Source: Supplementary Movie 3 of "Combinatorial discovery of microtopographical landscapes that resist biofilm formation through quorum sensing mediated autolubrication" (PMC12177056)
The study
The authors screen 2176 micro-topographies embossed into polymer for attachment of bacterial pathogens, and track single Pseudomonas aeruginosa cells on selected patterned surfaces and on flat polystyrene.

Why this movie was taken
It is the flat, unpatterned control, filmed about 2 min after P. aeruginosa PAO1 (mCherry-labelled strain) was added; companion movies show two patterned surfaces. The surface was pre-conditioned with tryptic soy broth plus 10% human serum; static culture, 37 °C. Imaging is differential interference contrast (grey), 40× objective, not fluorescence. Frames were drift-corrected and divided by the median projection of the series, a step used to remove fixed surface features. Coloured lines are computed tracks of individual cells; line colour indicates track speed (no colour key in the frames). Single panel; 1000 frames at 20 ms, about 20 s; printed clock 00:00:00 to 00:00:19. Scale bar 20 µm.

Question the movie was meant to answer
How do individual bacteria behave at a flat surface soon after being introduced: do they swim or stay in place, and do their paths have any preferred direction?

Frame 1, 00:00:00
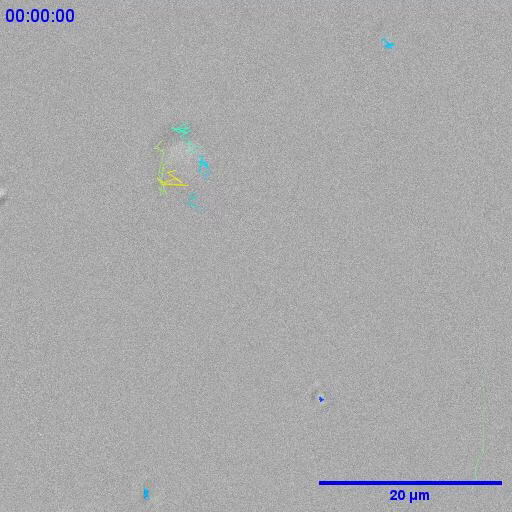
The system is *Pseudomonas aeruginosa* PAO1 meeting flat polystyrene coated with a conditioning film of broth and serum components. From other work, each cell is a rod 1-3 µm long, driven by a single polar flagellum at tens of µm per second, and it changes course mainly by reversing or pausing the motor. Near a wall, hydrodynamic drag holds swimmers close and bends their paths. First contact is usually reversible, often by one pole, while type IV pili and later adhesins secure the cell more slowly. The movie asks whether cells swim or stay, and whether a surface without ridges gives their paths any direction.

About two minutes after addition, the surface is sparsely populated and the few cells behave differently. One cell at lower centre has a track confined to under 1 µm, so it is probably held at the surface and wobbling. Two others, near the top and bottom edges, are similarly confined. A further compact body is cut off by the left edge, too little of it showing to tell whether it is held. Near the right edge, a faint, gently curved path about 10 µm long suggests a swimmer. The short zigzags ringing a diffuse body at upper left may be one out-of-focus cell or clump split by the tracker. Median division erases cells that never move, so firmly attached bacteria could be present but invisible.

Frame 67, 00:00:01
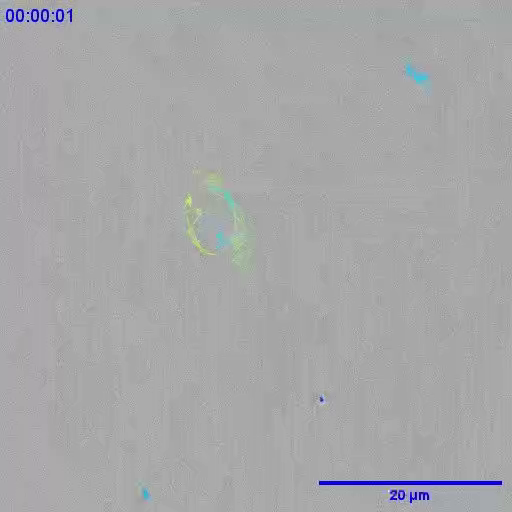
The flat surface now shows three kinds of behaviour: retention, slow displacement and fast swimming. The lower-centre cell stays in place and the bottom cell remains within about 1 µm, so both are probably tethered. The top cell was not lastingly confined, as I suggested earlier: after lingering, it shifts about 5 µm within roughly a second.

The diffuse body travels 7-8 µm in almost the same direction, and its ring of tracks moves with it, strengthening the view that these are fragments of one out-of-focus object. Their shared heading and speed of only a few µm per second suggest weak residual flow carrying unattached material, while the tethered cells resist it. Slow swimming by the top cell remains possible.

Near the right edge, a nearly straight track about 10 µm long appears and fades within a fraction of a second, consistent with flagellar swimming at tens of µm per second. With so few cells, the shared heading is no evidence of guidance by the surface.

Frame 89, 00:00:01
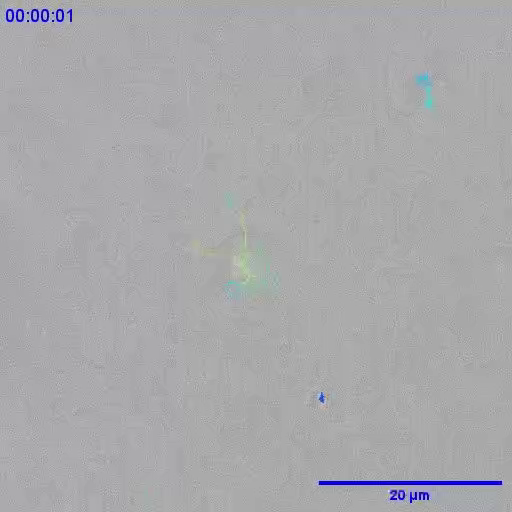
The cells now separate into one that is firmly retained and others held weakly or not at all. Over about 0.4 s the lower-centre cell jitters by less than 1 µm, fitting a body anchored at one point. The top cell lingers, then shifts roughly 2-3 µm and bends its heading. This stop-and-go motion suggests brief, weak contacts, with drag from slow fluid or gentle flagellar thrust moving it between them.

The bottom cell's track fades out without first moving away. It may have lifted out of focus, left across the nearby field edge or been lost by the tracker, so my earlier reading of it as tethered is now less secure.

The diffuse body keeps advancing in much the same general direction as the top cell, still compatible with shared drift. Its ring of tracks collapses into a patch on the leading side, probably because the tracker divides a changing blurred outline differently, so those fragments should not be counted as swimmers.

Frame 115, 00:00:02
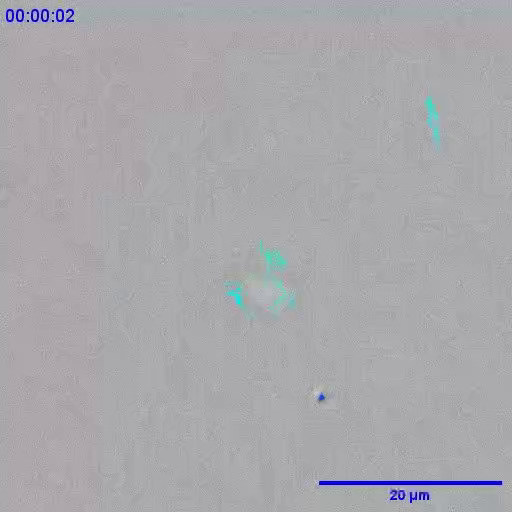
Free and anchored material separate more clearly in this half-second. The top cell no longer lingers. It advances about 3-4 µm along a nearly straight line, with no reversal or stop, so if a weak contact held it before, that contact has let go. Its average of roughly 6-8 µm per second is slow for a freely swimming *P. aeruginosa*.

The out-of-focus body moves about 3-4 µm in a broadly similar direction and so at about the same speed, making passive transport by residual flow the simplest explanation for both, although weak flagellar thrust in the top cell is not excluded. Fragment tracks again ring the body, so their earlier collapse to one side was a passing change in how the tracker split it.

The lower-centre cell keeps its position, its track shrinking to a compact spot well under 1 µm. It therefore resists whatever carries the others, probably through adhesive contact with the conditioned surface, but half a second of tighter jitter does not prove that its attachment has strengthened.

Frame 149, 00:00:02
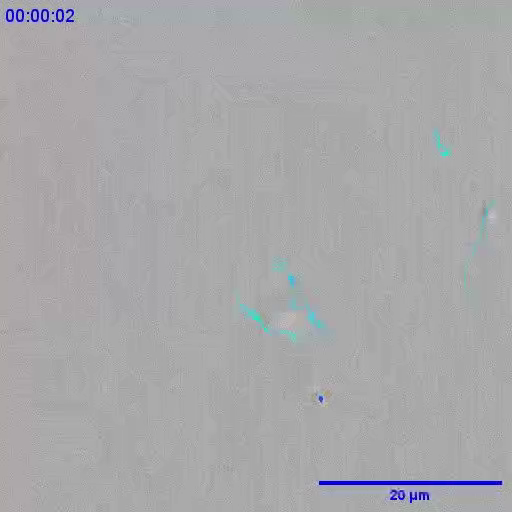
Fast swimming returns near the right edge while the slow material drifts on. A cell comes in from that edge and follows a curved track about 10 µm long, which already extends below it because the overlay runs ahead of the body. It advances about 4 µm in a little over 0.1 s, roughly 30 µm per second, as expected for flagellar propulsion. The path curves slightly, as wall drag could make it do, but one path shows no preferred direction.

The top cell advances a little over 1 µm, bends, and then its track end stays fixed while the older part fades. It may have stopped, but with no clear body there it more likely left focus or was lost, so this is not evidence of attachment.

The diffuse body moves another 4 µm or so, its fragment tracks now streaked along its course, supporting drift of one object. The lower-centre cell stays anchored.

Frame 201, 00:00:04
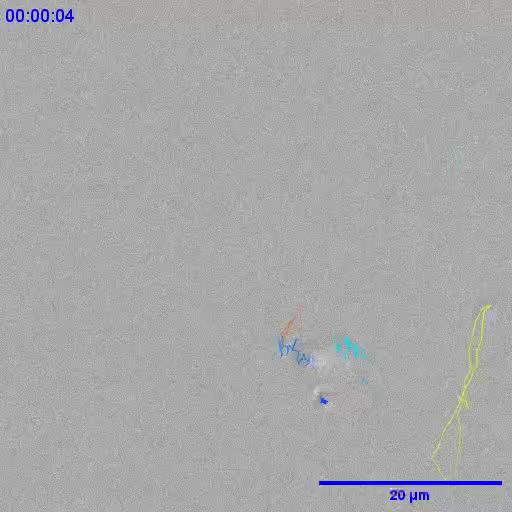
Flagellar swimming dominates this second, probably including a reversal. The cell near the right edge runs along its gentle curve at roughly 25 µm per second, then turns back toward that edge and disappears, without settling.

A longer track lower down runs out about 19 µm and returns almost along itself, crossing its own course. *P. aeruginosa* is known to retrace its path when its polar motor reverses, so this probably belongs to one faster swimmer. The faint body near the upper turn fits a cell about to reverse, although the tracker could have joined two cells. Retracing by one cell shows no preferred direction.

The diffuse body drifts another 5-6 µm and nears the lower-centre cell, which stays within a micrometre of its position, supporting real anchorage.

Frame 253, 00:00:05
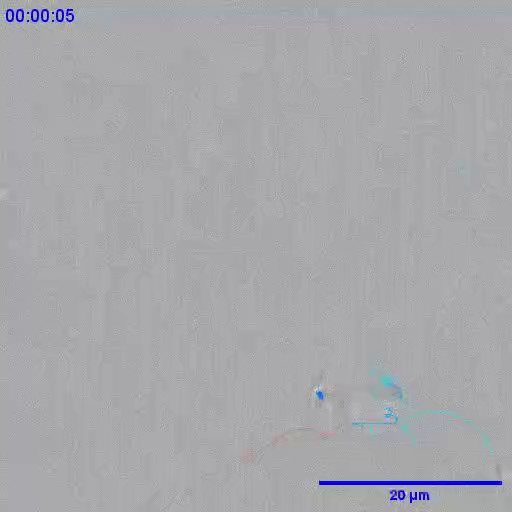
The anchored cell passes a useful test of its attachment: the diffuse body drifts about 7 µm, passing within a few micrometres, yet the cell stays within about 1 µm of its position. The body keeps its earlier heading and is neither held nor deflected, as expected for unattached material carried by weak flow. The tracker briefly joins one of its fragment tracks to the anchored cell's track, but the cell itself does not make that excursion.

The fast swimmer's retraced path fades toward the lower edge with no cell left behind, so that visit ended without retention. A new arc, about 12 µm long, rises from the lower right, where a slender body now lies near its start. It is probably another swimmer about to follow this curve, since the overlay leads the cell. A second arc beyond the diffuse body may continue the same path, broken where its fragments confuse tracking. The arc crosses the earlier retraced course's direction, giving no sign of a common swimming axis.

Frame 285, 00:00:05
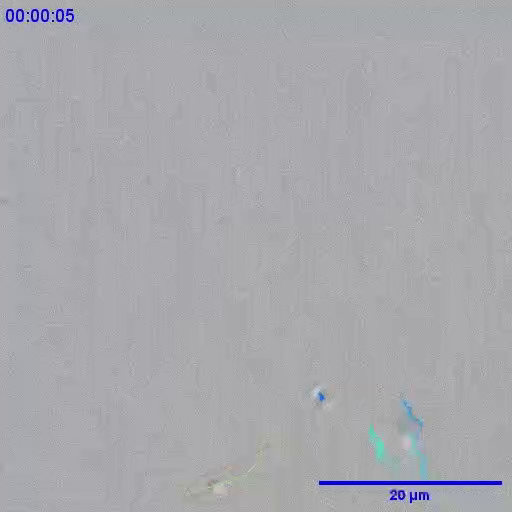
A fast swimmer crosses the lower surface and then turns straight back, as an abrupt switch of its polar motor would make it do. The slender cell expected at lower right appears along both arcs in turn, so one cell covers both and the tracker broke its path at the diffuse body. It runs down toward lower left at roughly 95 µm per second, well above the 59 µm per second reported for *P. aeruginosa* runs elsewhere (PMC6759568), so the figure leans on the stated frame interval.

Near the lower edge, the body becomes distinct and within a few hundredths of a second heads back, covering about 5 µm in 0.2 s. That reversal leaves no room for more than a momentary touch of the surface. The return is several times slower than the approach, whereas in open liquid this species swims equally fast both ways (PMC4817248); closeness to the wall or a changed flagellar shape could explain the difference. A new bent track leads back upward, and because the overlay runs ahead, the cell is probably about to leave rather than attach.

The diffuse body drifts another 4 µm or so on its old heading, while the anchored cell only jitters.

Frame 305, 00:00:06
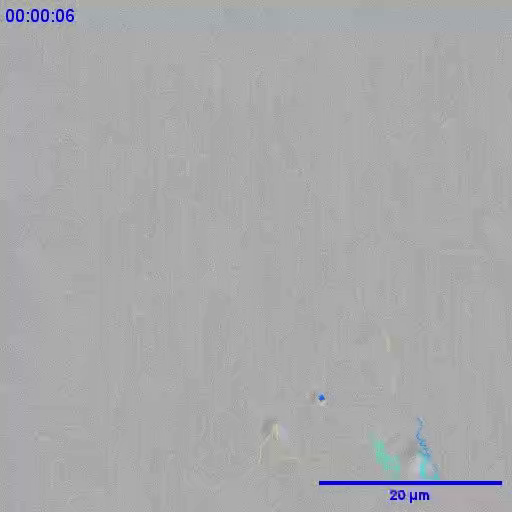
The swimmer near the lower edge leaves instead of attaching, as the bent track had suggested. Its body heads back upward about 9 µm in roughly 0.4 s, at a fairly steady 25 µm per second. This nearly opposite heading fits a polar motor that reversed, so any surface contact at the turn was too weak to hold the cell. The computed path beyond it hooks back a short way, crosses toward the diffuse body, then climbs past it. Because the overlay leads, the cell is probably about to turn again, though the tracker may have joined separate paths near that body. These changing headings show no preferred axis.

The diffuse body drifts another 2-3 µm or so on its old course. The anchored cell holds its position, but its residual contrast shrinks. Median division could cause this if the cell has pivoted back to its usual pose, so fading need not mean detachment.

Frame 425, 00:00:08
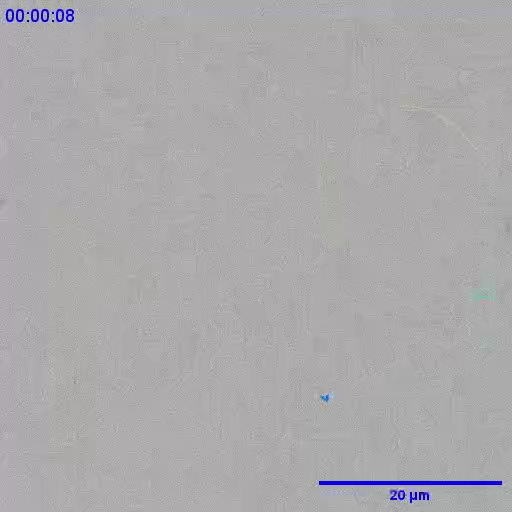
Swimmers sample the flat surface through loops and reversals, while the anchored cell remains held. The lower swimmer turns sharply at the end of its slow run and speeds up from about 25 to roughly 95 µm per second past the drifting body, so one cell swims at both speeds. It reverses within about 0.1 s, returns close to its old path and lingers near the lower edge for about 0.6 s, moving only about 3 µm. It then turns back the way it came, sweeps round an arc and heads out toward the left edge. The pause suggests a brief, weak contact or a motor stop, followed by release.

A second swimmer darts about 10 µm in from the top edge, reverses and leaves along the same line within 0.3 s. A third enters from the right, makes a smooth U-turn that wall drag could produce, and heads back at about 85 µm per second. Where it reaches the right edge, a cell, probably the same one, shuttles slowly for almost half a second, then moves off up the edge. These headings differ, with no visible common axis.

The drifting body leaves past the lower edge. The anchored cell's contrast returns and then weakens while its position holds, supporting pivoting rather than detachment.

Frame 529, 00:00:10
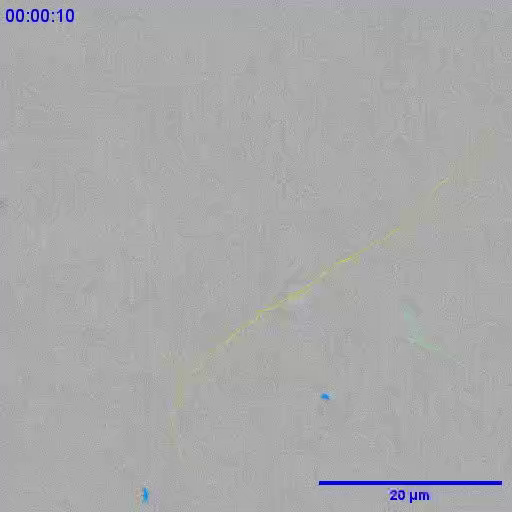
A held cell comes back into view at the flat surface, while others still swim past or reverse. Near the lower left edge, a short, slow track shrinks to a compact spot, and its cell stays within about 1 µm for roughly a second. It lies within half a micrometre of the cell seen near the bottom edge at the start, so it is probably the same cell, hidden by the median division while it lay still and now wobbling again. A new capture at exactly that spot is less likely, and no arrival is seen. The older anchored cell still only jitters.

The cell that lingered at the right edge sweeps round a C-shaped arc at about 80 µm per second and reverses. It returns along a slightly different line, stalls for about 0.2 s, then backs away at only about 30 µm per second before reversing again. Pole-driven reversals explain this shuttling, with brief surface contact possible during the stall.

Other swimmers make runs of about 30 µm, one nearly straight and one diagonally across the centre, its leading track bending downward. The varied headings still show no common axis.

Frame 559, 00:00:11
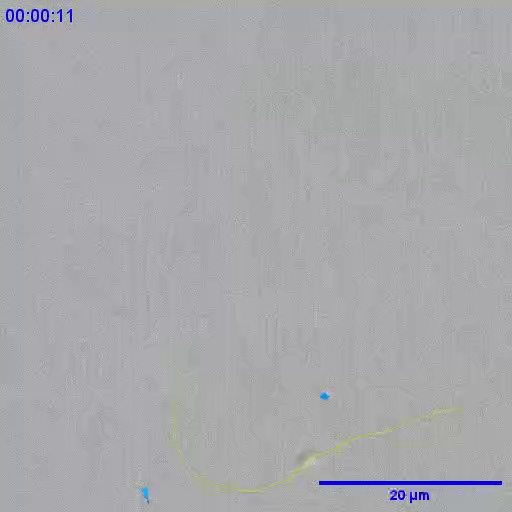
A fast swimmer makes a U-turn close to the surface without stopping, so it passes the flat polystyrene without being captured. It follows the downward-bending track noted earlier, comes down the diagonal, sweeps round an arc near the lower edge and leaves up and to the right, almost opposite to its entry heading. It covers about 40 µm in 0.6 s, roughly 65-70 µm per second on average, with no pause or retracing. That favours continuous propulsion with a curved path, probably from wall drag, over a motor reversal, although a sharper bend before the arc could reflect a brief swerve.

The short spur at that bend is probably a tracking fragment, because the body was not seen to enter it.

The right-hand shuttling cell's track fades with no cell left there, so its pause led to no lasting retention. The older anchored cell only jitters. The lower-left cell wobbles within about a micrometre, strengthening the case that it is tethered.

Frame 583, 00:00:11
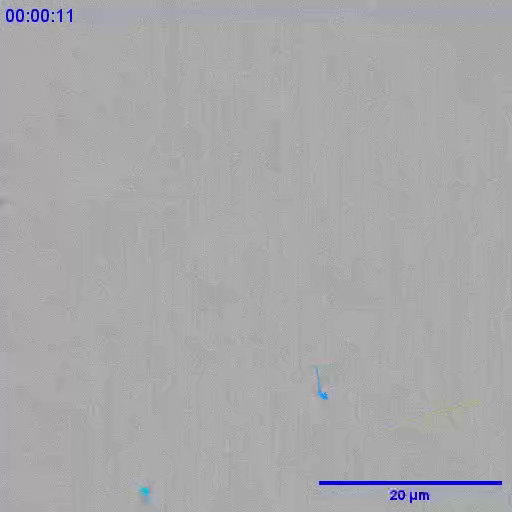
The fast swimmer leaves without being retained: after its U-turn it keeps steady flagellar propulsion, covering about 22 µm in 0.3 s, still near 70 µm per second, and exits past the right edge with no pause or reversal. The curve therefore turned it around without costing it speed.

The two held cells keep their places. The lower-left cell's track tightens toward a spot of under 1 µm, fitting continued tethering. The older anchored cell's track, however, gains a nearly straight spur of about 3.5 µm away from its usual spot, and no distinct body is seen moving along it. The tracker may have linked a passing faint signal, as it did when the diffuse body went by, but because the overlay leads the cells, a coming excursion or release cannot be excluded.

A body flashes into view at the left edge, at the height where one was cut off by the edge in the opening frame and showed again near 5 and 9 s. A cell that stays there and shifts its pose from time to time is therefore more likely than a new arrival.

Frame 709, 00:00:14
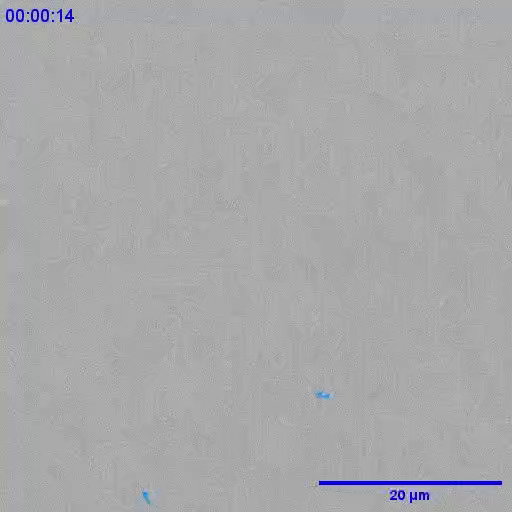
Retention dominates this interval: the two held cells keep their places while swimmers become rare. The older anchored cell's spur widens into a small triangle, then disappears within about a second. No body is seen travelling it, and the track shrinks back to under 1 µm at the usual spot, so a linking error is more likely than an excursion. Its later 1-2 µm spread fits pivoting about an anchor.

The lower-left cell's track fades out and then resumes within about a micrometre as a short line. Its contrast probably dropped as it lay near its usual pose, although release and quick replacement cannot be excluded.

A faint signal at the left edge recurs at the same height, switching between dark and light, so this is perhaps a third held, wobbling cell rather than a passer-by.

The one swimmer seen enters from the right near the top corner at about 70 µm per second, slows almost to a standstill for a little over 0.1 s, then speeds up and leaves across the top edge. The stop fits a motor pause or a touch of the surface that failed to hold the cell.

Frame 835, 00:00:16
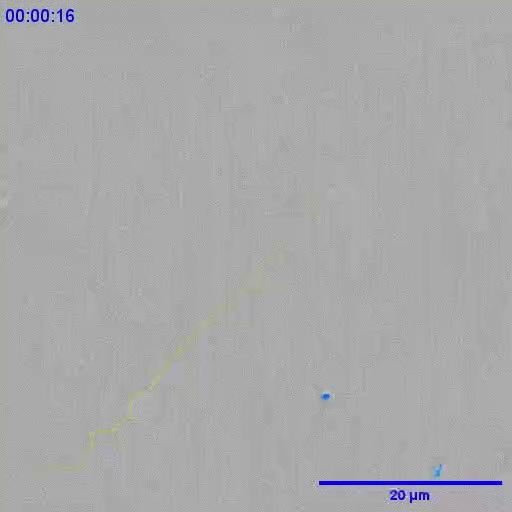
Retention prevails for about 2 s, broken only by a body glimpsed at the right edge, until flagellar swimming resumes near the end. The older anchored cell holds its place, its track shrinking again to a spot under 1 µm, so its hold has outlasted several passing swimmers. The lower-left cell's track fades early and does not return. No departure is seen, so it may have settled into its usual pose or been released, which leaves its continued tethering uncertain. The signal at the left edge is now present most of the time at the same height, making a third held cell more likely.

A new track then enters near the lower left and extends about 36 µm toward the centre, running ahead of a faint body that follows it at about 65-70 µm per second. Its first part zigzags before straightening. These kinks could be brief swerves, but on so faint and out-of-focus a swimmer they are as likely position errors. One diagonal run shows no common axis.

A compact track about 1 µm across also appears at lower right, perhaps a cell pausing or newly held.

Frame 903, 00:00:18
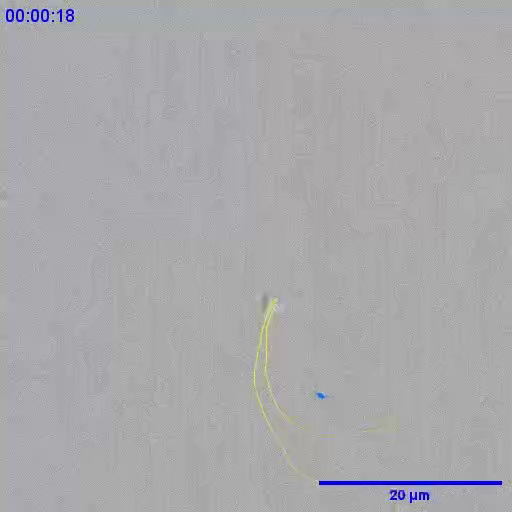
The swimmer followed in the last note stays near the surface and turns right round without being captured, then apparently reverses its polar motor. After the diagonal run it sweeps clockwise through a wide loop, roughly 18 µm across, at about 65-70 µm per second. Its body becomes distinct along this path, so the diagonal track was a real swimmer; the early zigzags were probably position errors while it was out of focus. Wall drag on a rotating cell and flagellum can produce such sustained circling.

The body now sits at the loop's tip, having covered only about 10 µm in the last 0.2 s. The leading track folds back almost along itself toward the lower edge, so the cell is probably pausing or starting to back out. A loop with retracing shows no preferred axis.

The anchored cell keeps its place although the swimmer passes within about 4-5 µm; its track lengthens slightly, fitting wobble. The compact lower-right track creeps about 2 µm, then vanishes, weakening the idea of a newly held cell.

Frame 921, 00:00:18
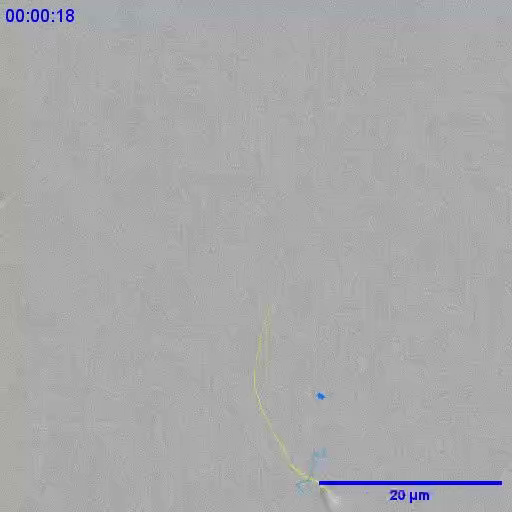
The swimmer does reverse: it backs out of the loop tip and leaves toward the lower edge without being captured. Its body follows the track that had already folded back, covering about 25 µm in 0.36 s, near 70 µm per second on average. It is almost still at the tip, reaches full speed within a few hundredths of a second, slows briefly to perhaps 50 µm per second near the lower edge, then crosses it. The slowing could be a motor hesitation or a brief touch of the surface, but it does not hold the cell.

The path bends clockwise on the way in and anticlockwise on the way out. Close to a wall, a cell driven by a left-handed helical flagellum circles one way when pushed and the other way when the motor reverses and pulls it, as used to read motor direction in *Helicobacter pylori* (PMC7834020). This favours motor reversal over a sharp forward U-turn.

Slow, ragged tracks appear near the lower edge with no distinct body of their own, so they could be tracking fragments or a cell too faint to see. The anchored cell stays within about 1 µm, and the signal at the left edge recurs at the same height, again fitting a third held cell.

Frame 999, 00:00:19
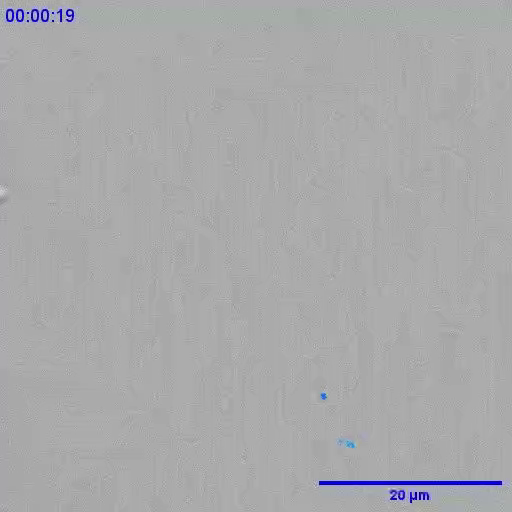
The surface returns to sparse retention: the fast swimmer does not come back after crossing the lower edge, and its track fades. The anchored cell keeps its place as its track tightens to well under 1 µm, so its hold has lasted nearly the whole 20 s. At the left edge, a cell's contrast strengthens within about a micrometre of its usual height, supporting a third held cell that wobbles.

One of the ragged tracks near the lower edge persists for about 1.5 s, so a faint, slow cell is now more plausible than a tracking fragment, although no distinct body shows. It wanders several micrometres up and rightward, then slows to within about 2 µm. That course opposes part of the diffuse body's earlier downward drift, so weak thrust or random motion may contribute; its late slowing is too short to show attachment.

Over the movie, most visible swimmers leave after curving or reversing, few cells stay, and no common axis appears, although this sample is small.

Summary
*P. aeruginosa* meets flat, serum-conditioned polystyrene in two main ways: a few cells are held, while others swim past on a polar flagellum. The lower-centre cell stays within about 1 µm of its place from 0 to 19 s, wobbling as if anchored. The lower-left cell seen from about 10 to 14 s lies within half a micrometre of the bottom cell seen at 0-1 s, so it is probably one cell that is visible only when it moves. A left-edge signal recurs at one height near 0, 5, 9 and 11 s and most of the time from 14 to 19 s, so a third held cell was probably there from the start.

From 0 to about 7 s, an out-of-focus body drifts past at about 7 µm per second, probably in weak flow. Swimmers curve, turn round or reverse, most clearly at 4-11 and 16-18 s, then leave. The longest pause, near 7 s, lasts about 0.6 s, and no arrival clearly ends in lasting attachment.

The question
The movie answers partly. Cells do both: the frames at 0, 14 and 19 s show held cells, while those at 2 and 8 s show curved swimming paths. The loop and reversal near 18 s show a swimmer leaving after close passage. The proportion that stay cannot be measured, because median division hides motionless cells and swimmers enter and leave a small field.

The paths show no common axis: diagonals, loops, U-turns and retraced runs differ in heading. The shared heading at 0-2 s is better explained by drift. With few swimmers in 20 s, a weak bias is not excluded. In sampled frames of the companion movie over unit 881, several tracks lie along the channels between features, but the effect of topography needs counted headings in all three movies.

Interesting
Held cells fade and reappear at the same places (0, 14 and 19 s). They may alternate between rest and pivoting, driven by the flagellum or by Brownian motion. Wobbling of pole-attached cells is known in this species (PMC6759568). I am fairly confident of the recurrence, but not of its cause. Undivided images or mCherry fluorescence, with flagellar and pilus mutants, would test it.

One swimmer changes speed several-fold. It runs in at about 95 µm per second near 5.3 s, backs off at about 25 after reversing, then returns to about 95 near 6.2 s; another backs away at about 30 after an 80 µm per second arc (9-10 s). In open liquid this species swims equally fast both ways (PMC4817248). Closeness to the wall, or a flagellum wrapped round the body as in slow-swimming *P. putida* (PMC5711944), could explain it. Confidence is good for the change, which the bodies show directly, low for the cause, and moderate for absolute speeds, since 59 µm per second is reported for runs elsewhere (PMC6759568). Labelled flagella, three-dimensional tracking and stator mutants would help.

The loop near 18 s bends clockwise going in and anticlockwise coming out. Motor reversal near a wall switches the turning sense in this way in *H. pylori* (PMC7834020) and might help cells escape the surface. Confidence is moderate for reversal and low for escape, since this is one event. Three-dimensional tracking of wild type and reversal-deficient mutants would test both.

